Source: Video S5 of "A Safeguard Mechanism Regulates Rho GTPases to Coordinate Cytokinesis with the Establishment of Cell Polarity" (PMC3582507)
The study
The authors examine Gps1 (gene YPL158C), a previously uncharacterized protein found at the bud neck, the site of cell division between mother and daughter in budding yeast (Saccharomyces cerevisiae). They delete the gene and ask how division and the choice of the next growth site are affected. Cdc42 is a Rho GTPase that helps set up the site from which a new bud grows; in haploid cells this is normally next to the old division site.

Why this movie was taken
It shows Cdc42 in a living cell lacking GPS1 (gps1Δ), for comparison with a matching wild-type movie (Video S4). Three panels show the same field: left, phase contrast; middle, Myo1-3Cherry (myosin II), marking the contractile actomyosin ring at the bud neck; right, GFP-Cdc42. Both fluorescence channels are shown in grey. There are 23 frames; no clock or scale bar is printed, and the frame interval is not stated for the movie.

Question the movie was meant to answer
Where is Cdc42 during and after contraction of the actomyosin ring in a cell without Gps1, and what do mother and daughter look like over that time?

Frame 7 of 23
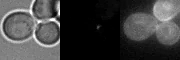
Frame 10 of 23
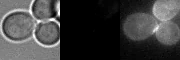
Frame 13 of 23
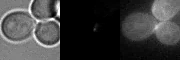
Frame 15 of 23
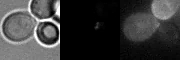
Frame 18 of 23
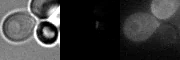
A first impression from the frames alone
Cdc42 stays in the old division plane instead of leaving before Myo1 returns. Seen: the Cdc42 band appears after Myo1 is gone, brightens by frame 10, and remains at the interface as Myo1 reappears in frames 12-14. Per the earlier notes, wild-type Cdc42 also arrives here but slides along the mother's edge by the equivalent stage. Inference: the defect may lie in Cdc42 clearance or displacement, not in recruitment. Total GFP-Cdc42 does not report activity, and apposed membranes hide which cell owns the band.

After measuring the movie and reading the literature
Without Gps1, Cdc42 lingers in the division plane
In the one filmed yeast cell lacking Gps1, the polarity protein Cdc42 is still at the old division plane when the next myosin ring begins to form, whereas in the one matching normal cell it has begun sliding away; the source paper already reports this defect.

Untested first: this movie cannot reveal cause, Cdc42 activity, depth, or which cell owns the signal. What follows rests on one gps1Δ cell and one wild-type cell.

After yeast division Cdc42 gathers at the closed neck, then moves to a site beside it where the next bud and myosin ring form. The first reader saw that, without Gps1, this move had not happened when myosin returned. The pixels agree. The patch appears as myosin vanishes (frame 8), peaks at frames 10-11, and sits at about 0 px from the old ring centre at frame 12, when myosin returns, and at 0 to 0.7 px at frame 13. In wild type it is 2.5-4.4 px away when myosin returns (frame 13) and 5.4-8.4 px two frames later. This holds across 36 detection settings and three reference frames.

Three measurements qualify it. At frame 10 the mutant patch is displaced by -1.0 to -1.7 px in every setting; at frame 14 it has moved about 2 px the other way, still within the old ring's length; and in the daughter's frame the wild-type slide before frame 13 is small (0.6-1.3 px at frames 11-12), because the mother rotates. The contrast is therefore firm only from myosin return onward. In another gps1Δ cell, filmed with Rho1, myosin returns 7-10 px from the old ring, as in wild type, so the defect is not universal.

Seen: initial arrival of total Cdc42 is at the same stage and of similar strength. Inferred: why it is there. 'Clearance rather than recruitment' is only partly supported, because the paper shows the activator Cdc24 at the neck and early arrival of the effector Cla4; failure to block local activation fits as well.

The source already reports this. Figure 4A uses this very cell, giving 38% of 16 gps1Δ cells, with the normal shift in 100% of 20 wild-type cells. It adds an active-Cdc42 reporter, electron microscopy of buds inside the old neck, and rescue by bud1Δ, cla4Δ or cdc42-T35A. A 2020 review repeats the mechanism.

One wording differs. The authors say Cdc42 shifts sideways at 10 min and returns by 14 min (frames 10 and 12, timing inferred). I measure a real excursion, but about 0.2 um, for one frame, within the old ring's length. 'Leaves and returns' and 'stays with a wobble' both fit one projected cell. Confirmed observation, already explained by its source; low interest.

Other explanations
1. Leave-and-return, the paper's version (white arrow 10 min = f10, red asterisk 14 min = f12). For: f10 displacement -0.9 to -2.4 px in every setting and reference; low-end ROI peaks at f10. Against: only 0.15-0.4 um, one frame, within the old ring's length. About 0.5 versus continuous residence with a wobble; undecided.
2. Lateral move hidden by projection (3-5 z-sections projected). For: 2D only; Myo1 ends 3-5 px off centre. Against: TEM and Gic2-PBD population data. About 0.15 for this cell.
3. Wild-type slide is only mother rotation. Partly true before f13, but the daughter frame still gives 2.5 px at f13 and 5.4-9.9 px by f15-17. About 0.05 as a full explanation.
4. Some of the band belongs to the daughter: most disappears when it lyses at f15 (residual 0.67 to 0.37), a weak cone staying on the mother. About 0.3 as contributor; untested.
5. Bleaching, scaling, clipping: rejected.

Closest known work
PMC3582507 (source, opened): same cell and same defect; differs only in saying leave-and-return rather than stay.
PMC7328677 (2020 review, opened at passages): nearest other paper; Gps1 acts in parallel with Rga1 against Cdc42 repolarization at the current division site. Same mechanism, no tracking of this cell.
PMC2117650 (recalled as the rga1Δ inhibition-zone study): not in the open collection, so unread; the source credits earlier rga1Δ work.
Left as new: only a measured displacement (about 0.2 um) for the excursion the authors call a shift and return.

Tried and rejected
Bleaching, clipping and display scaling. Mother drift: registered. Mother rotation: gps1Δ within 2 degrees; wild-type estimate hit the 16 degree search limit, so repeated in daughter frames, which shrank the wild-type slide. Circle-fit angle: noisy, daughter fit fails after f14 (gps1Δ, lysis) and f15 (WT, defocus). gps1Δ patch detection after f19 locks on noise and is not used. S1-S2 Myo1 positions measured (values with Myo1 peak below about 35 are noise). Video S3 not examined: GFP-Rho1 and propidium iodide, no Cdc42 or Myo1.

